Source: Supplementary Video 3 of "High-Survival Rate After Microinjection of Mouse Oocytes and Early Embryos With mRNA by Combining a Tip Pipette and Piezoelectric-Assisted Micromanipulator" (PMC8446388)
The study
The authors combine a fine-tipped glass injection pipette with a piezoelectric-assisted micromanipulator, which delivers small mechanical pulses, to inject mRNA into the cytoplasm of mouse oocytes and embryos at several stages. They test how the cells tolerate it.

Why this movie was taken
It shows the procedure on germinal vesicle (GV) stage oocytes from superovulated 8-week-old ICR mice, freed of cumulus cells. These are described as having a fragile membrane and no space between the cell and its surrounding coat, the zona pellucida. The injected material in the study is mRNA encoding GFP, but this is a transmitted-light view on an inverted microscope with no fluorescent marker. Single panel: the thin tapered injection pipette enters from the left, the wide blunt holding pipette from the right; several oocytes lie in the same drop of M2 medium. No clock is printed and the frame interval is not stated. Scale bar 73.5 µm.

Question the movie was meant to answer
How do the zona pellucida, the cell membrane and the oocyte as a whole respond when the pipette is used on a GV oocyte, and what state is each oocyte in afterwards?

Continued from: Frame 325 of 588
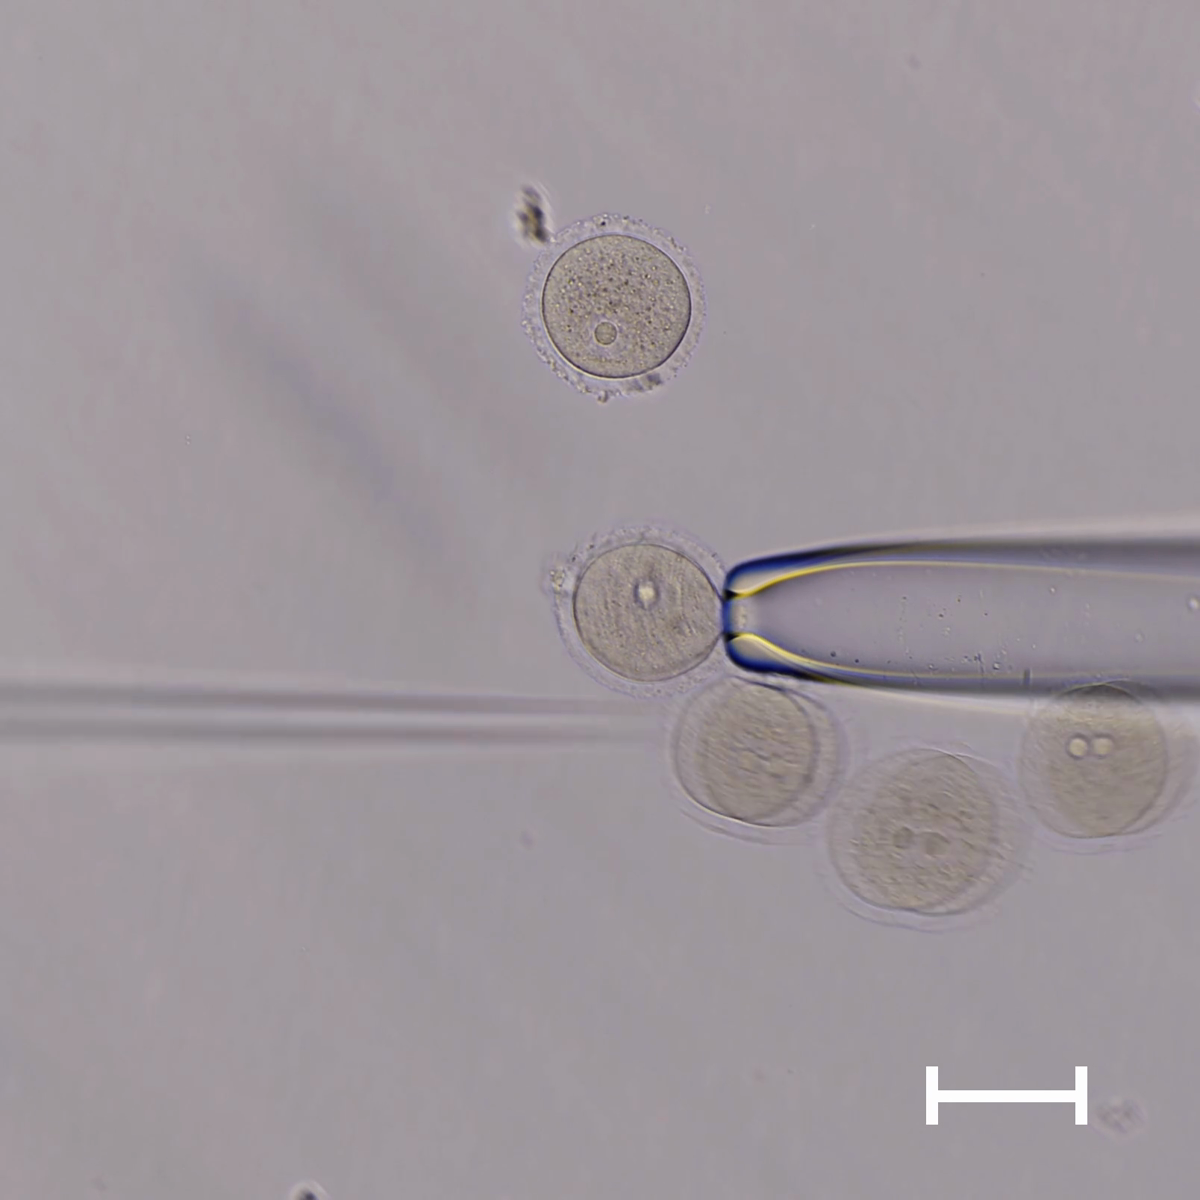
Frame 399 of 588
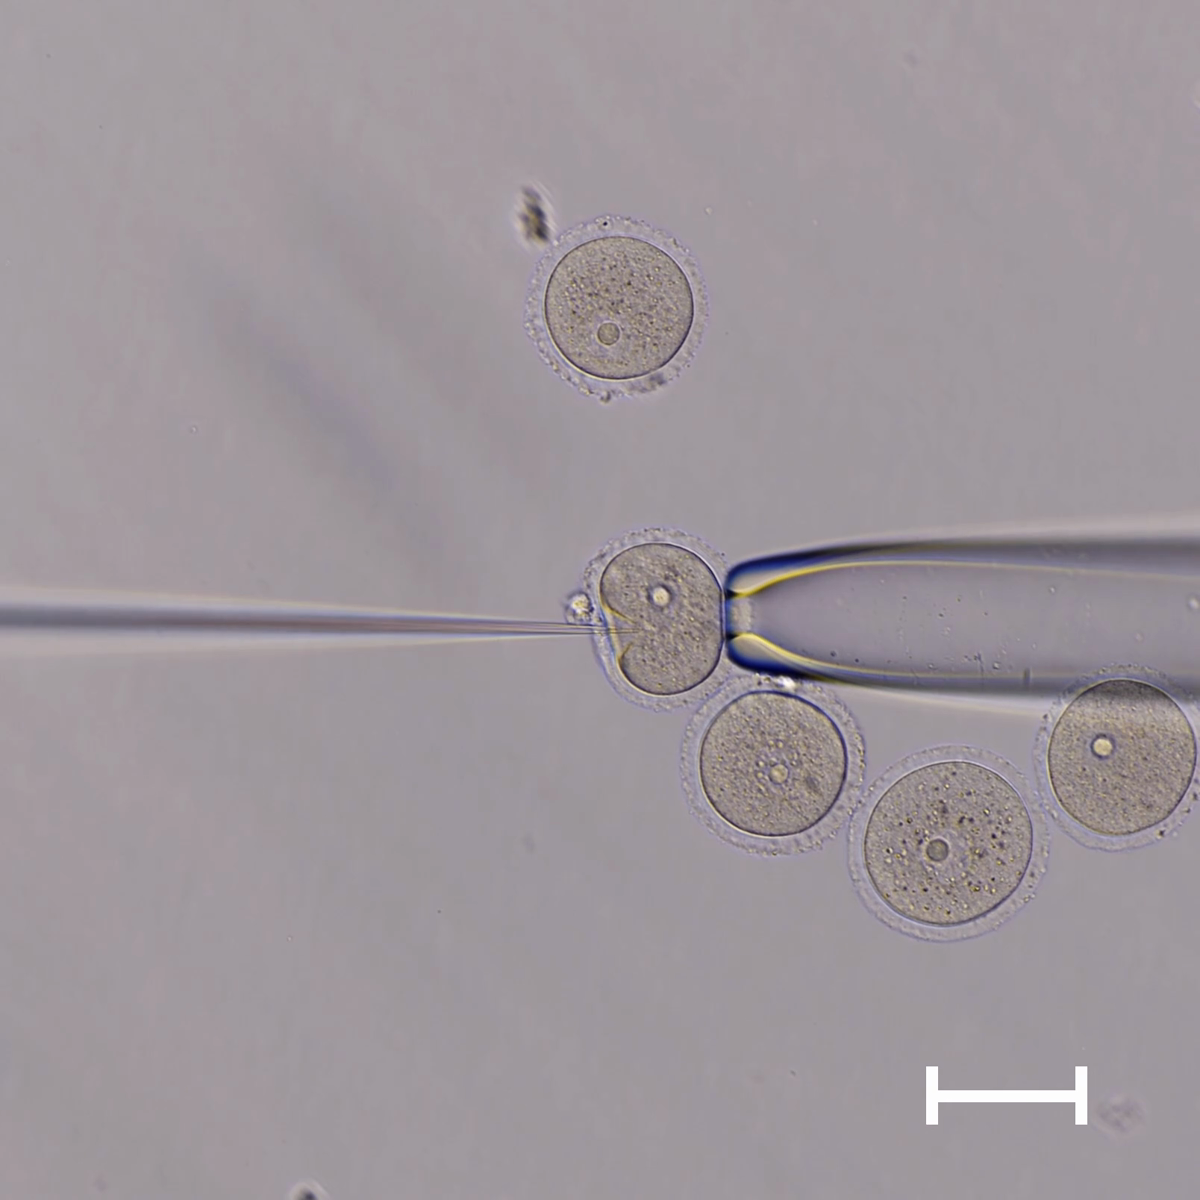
The fourth oocyte's zona has probably been perforated, and its membrane and cortex now give way as in the earlier cells. The near side flattens and caves into a hollow, which persists and draws in toward the tip as folded, inward-curving lips. The zona only flattens around the shaft, with a gap beneath it, so the soft cell rather than its coat takes most of the deformation. The membrane still converges on the tip, so it looks stretched rather than pierced. The cell shortens to about 59 µm along the push and reaches 71 across it. Its nucleolus stays compact beside the tip's path, and no cytoplasm escapes; delivery is not shown.

The third oocyte, now sharp, is round at about 68 µm, with a continuous membrane and one nucleolus ringed by small granules or vesicles, probably around or within an intact germinal vesicle. That strengthens the case against early lysis. The first and coarse-grained oocytes also remain closed and round, each with one nucleolus.

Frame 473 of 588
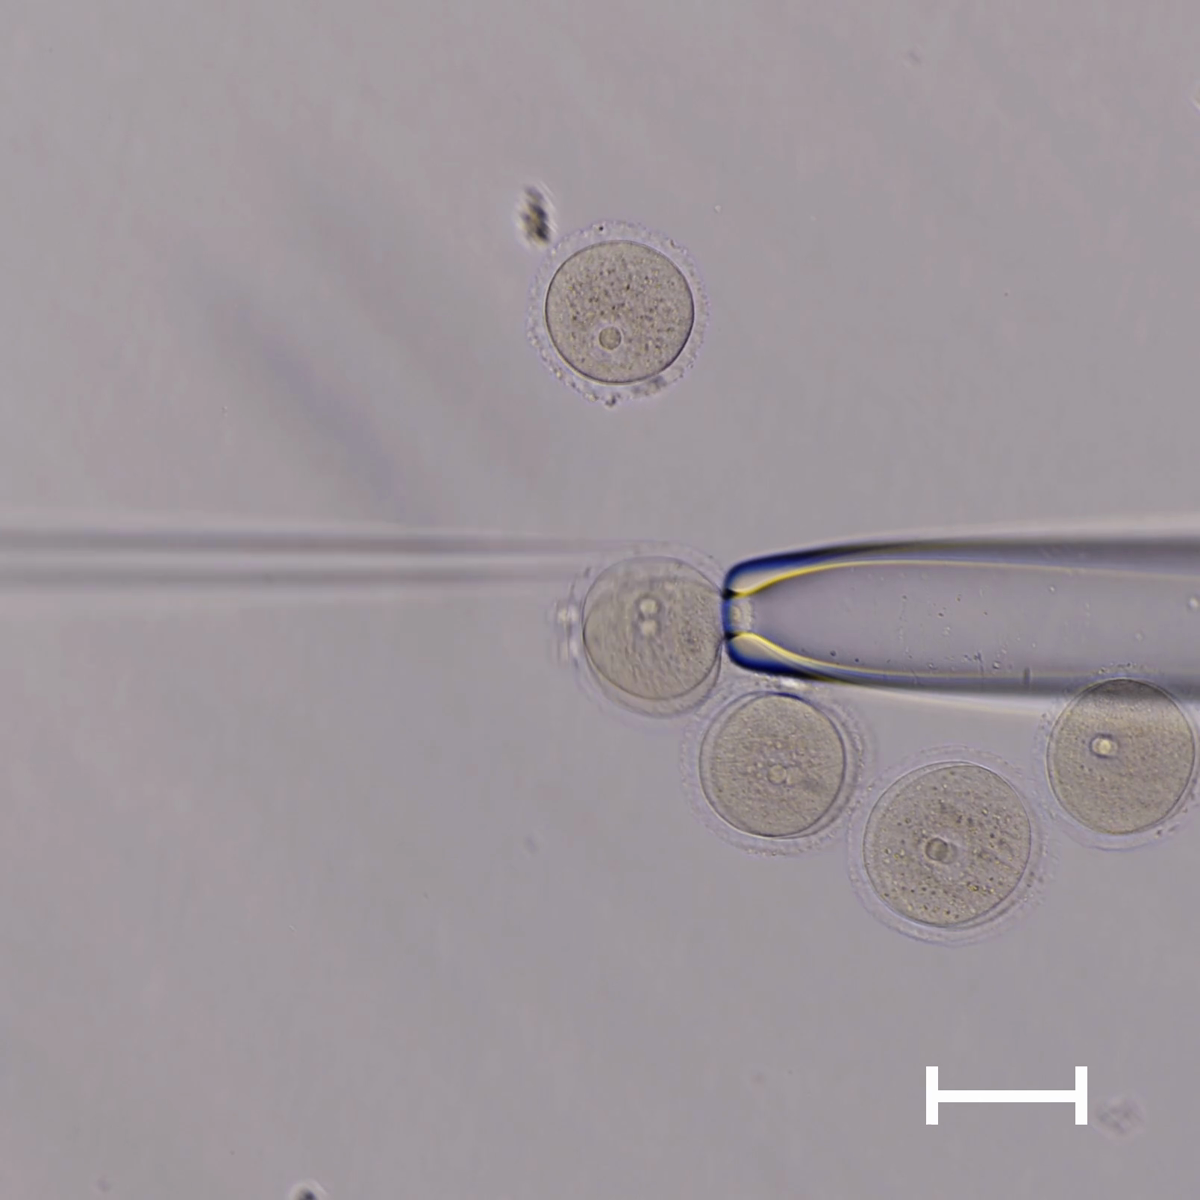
The fourth oocyte's membrane and cortex yield for a long time before they give way, so this cell, like the coarse-grained one, is not pierced at the first push. Its hollow persists and reshapes through most of the interval, and the tip then shifts and presses obliquely, flattening the zona together with the cell.

A sudden change follows, which briefly jolts the cell and its neighbours. The tip is left deep in the cytoplasm while the folds of membrane slide back along the shaft, until they lie about 25 µm behind it. The cell then rounds up with the tip still plainly inside, and only afterwards does the pipette withdraw. The load therefore did not ease by retreat: the stretched membrane was very probably pierced, as in the third oocyte.

In the last sharp view after withdrawal the cell is about 70 by 72 µm, without a visible leak or lasting dent, which argues against immediate lysis and for resealing. Its paired nucleoli at the end are motion blending as the shaft pushes it. Delivery remains unresolved.

The three treated neighbours stay closed and round, and the last uninjected oocyte is unchanged.

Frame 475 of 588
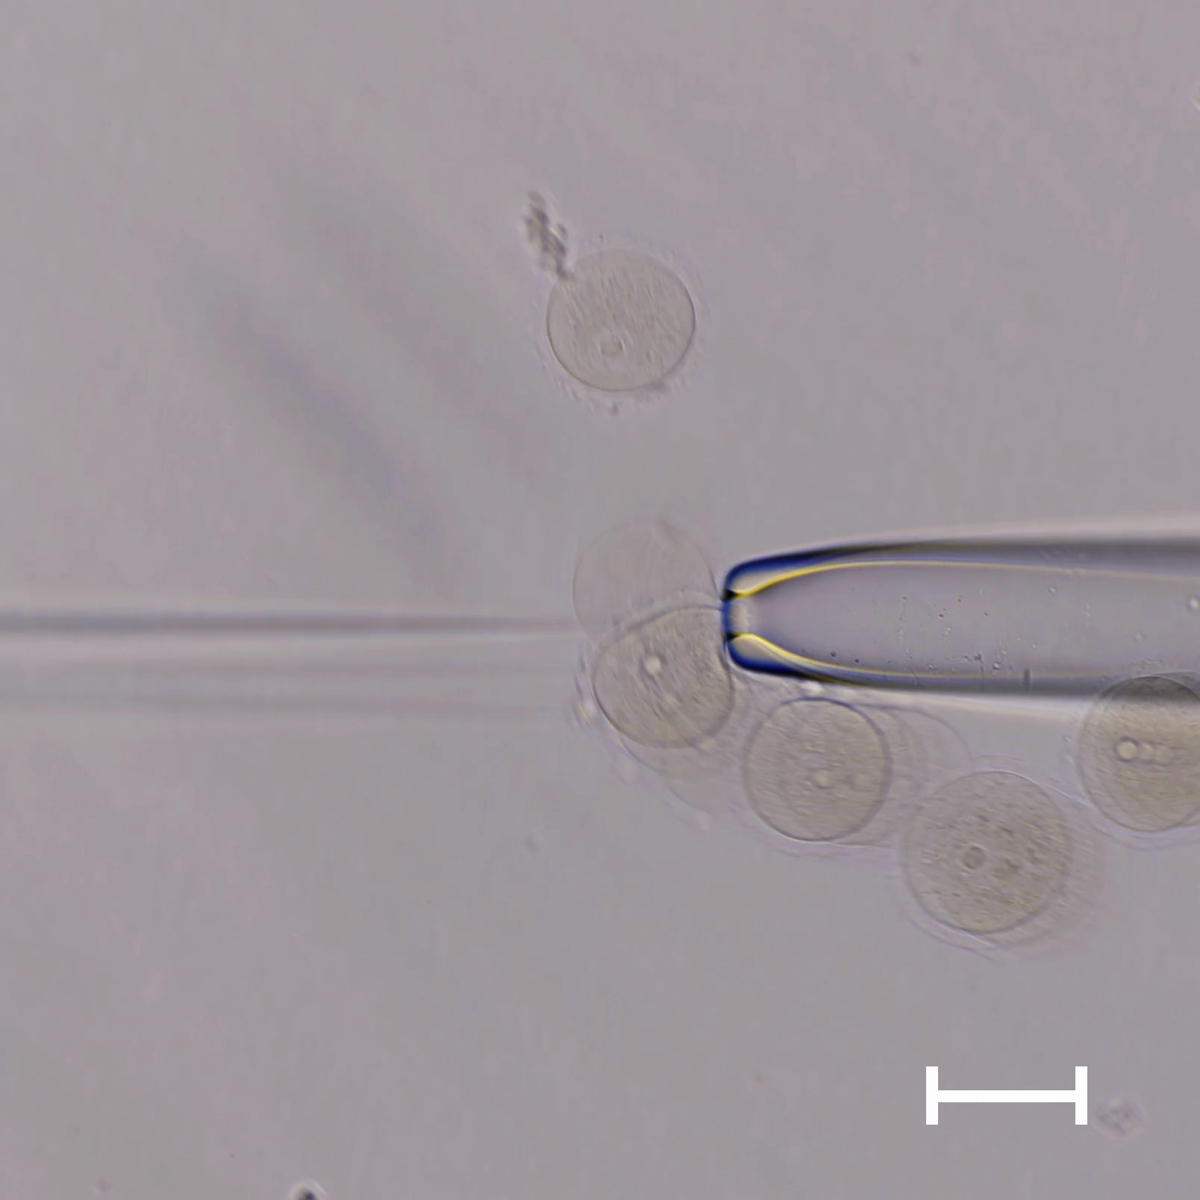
The fourth oocyte tolerates being swept off the holder right after treatment, as the earlier cells did. The pipette pushes it sideways past the holder's rim, which briefly presses into its flank. The cell then follows its coat, along with the fragments stuck to it, and still measures about 67 µm across, with a nucleolus and no visible spill. The membrane and cortex can therefore take a second load from a new direction, so any breach is probably sealed or very small. Fine damage remains hidden by motion blending, which also multiplies the nucleoli.

The three treated neighbours are shunted ahead, probably by contact between their zonae, and remain closed and round.

The pale disc at the holder's mouth is not a lysed cell or escaped cytoplasm. It is probably the last uninjected oocyte being brought in, blended across successive moments, because that oocyte fades at its resting place in the same frame. Its state must await a sharp view.

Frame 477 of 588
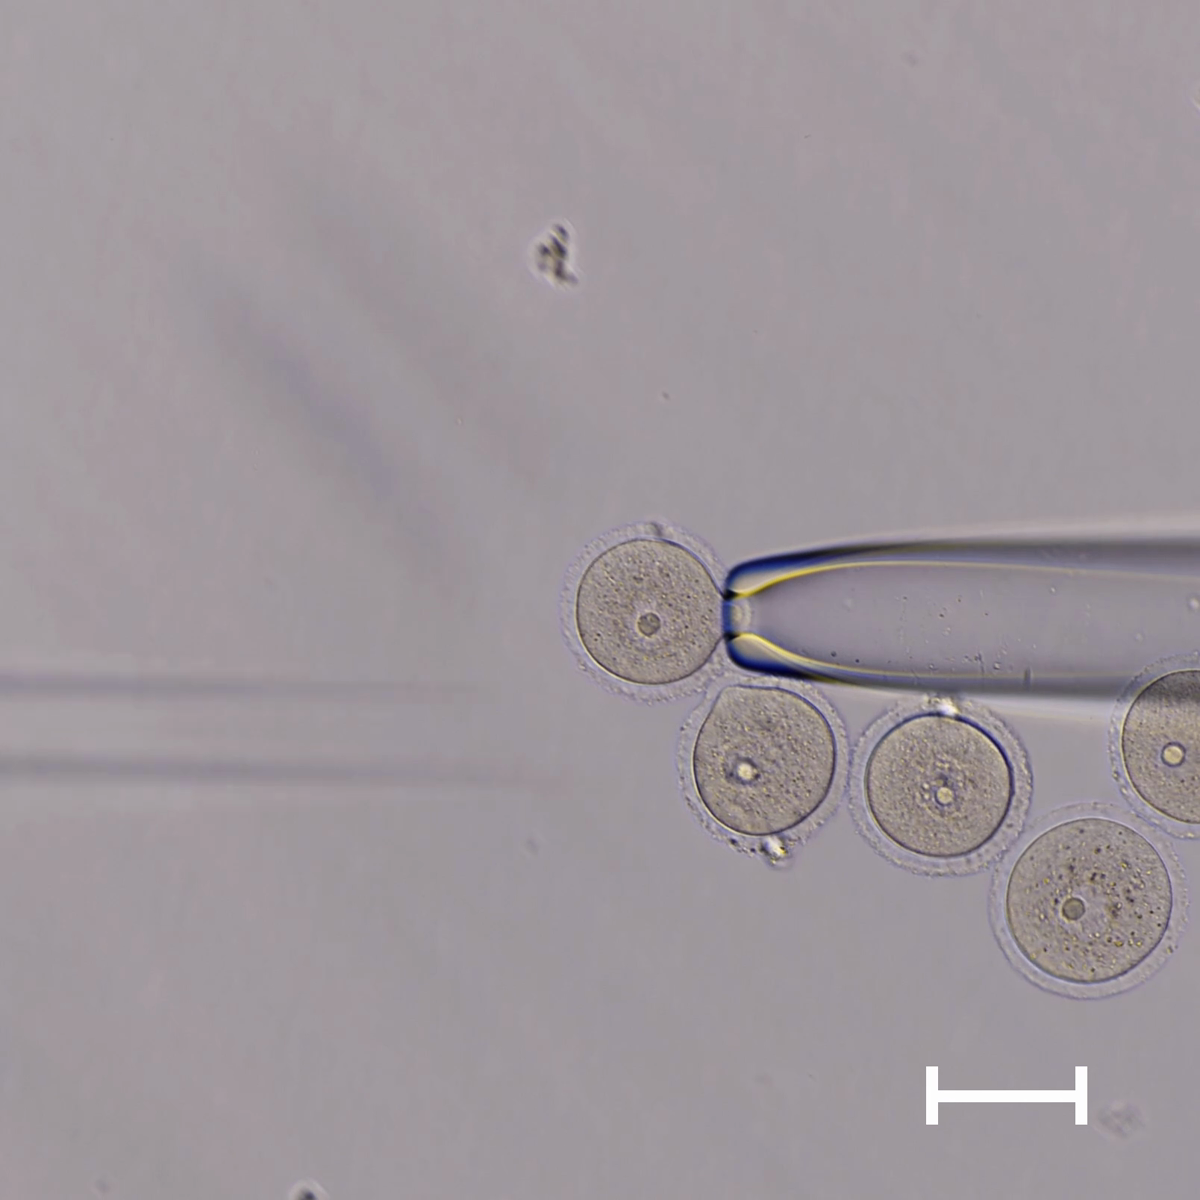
The fourth oocyte has survived the sweep as a closed cell, but its surface keeps a small angular corner above a flattened side. The cell is about 67 by 70 µm, with a single compact nucleolus and no escaped cytoplasm. It rolled roughly a quarter turn as it was released: the fragments on its zona moved to its far side and the nucleolus turned by about the same angle, so coat and cell rotated together. Traced back, the corner matches the flank the holder gripped and its rim pressed, rather than the injection site. It is probably a slowly relaxing cortical dent or suction mark, though local damage is possible.

The pale disc was indeed the last uninjected oocyte. Now held, it is about 68 µm across, finely granular, with one nucleolus and a slight pull toward the holder; the injection pipette has not touched it there.

The third and coarse-grained oocytes stay round, each with a continuous membrane and one nucleolus. The first, partly out of view, also looks intact.

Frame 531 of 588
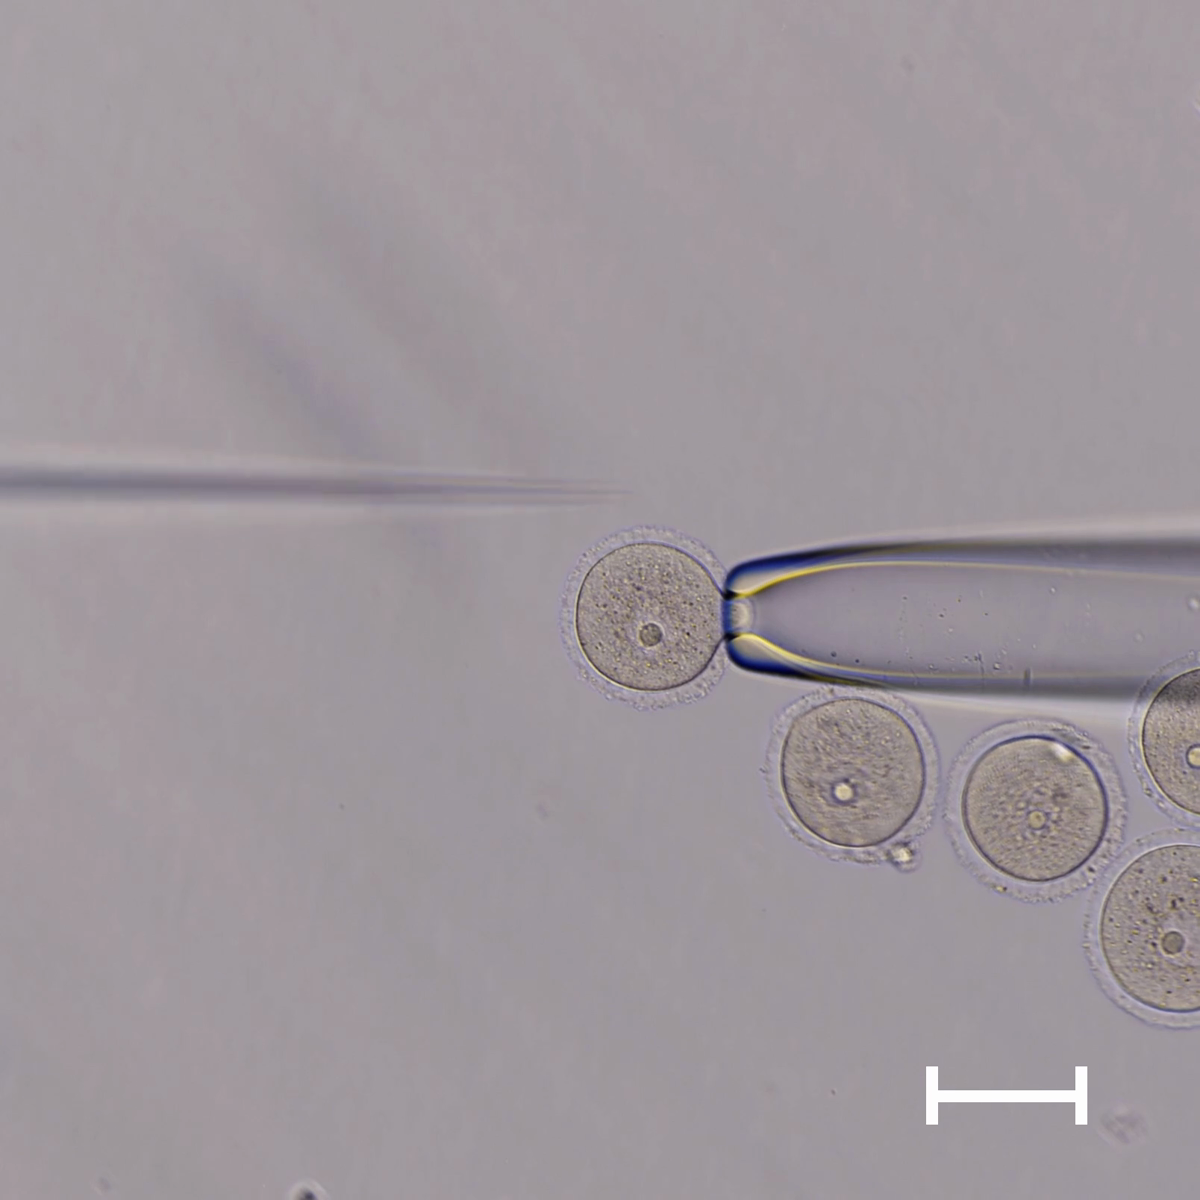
The fifth oocyte, the last untreated one, goes through the full cycle quickly. The membrane and cortex cave into a deep, skewed hollow with the tip at its apex, and after only about eight frames they spring back to a small notch. The tip is then visible in the cytoplasm about 20 µm beyond the membrane, so the membrane has very probably been pierced and slid back along the shaft, as in the other four cells. Withdrawal leaves a round cell without a leak. Delivery remains unseen.

The shaft then sweeps this cell off the holder. Its membrane stays drawn toward the mouth and it slips free with a peaked edge, but almost at once it is held again, probably by suction. It takes this extra load and is round again, about 70 µm across, evenly granular, with one compact nucleolus, so any hole is sealed or very small. The small particle on its zona was knocked off as the shaft passed.

The fourth oocyte's angular corner is gone, favouring a reversible cortical dent over lasting damage. It has rolled slightly with its coat but keeps a smooth outline. The third oocyte also stays round with its vesicle-ringed nucleolus; the visible parts of the first and coarse-grained cells look intact.

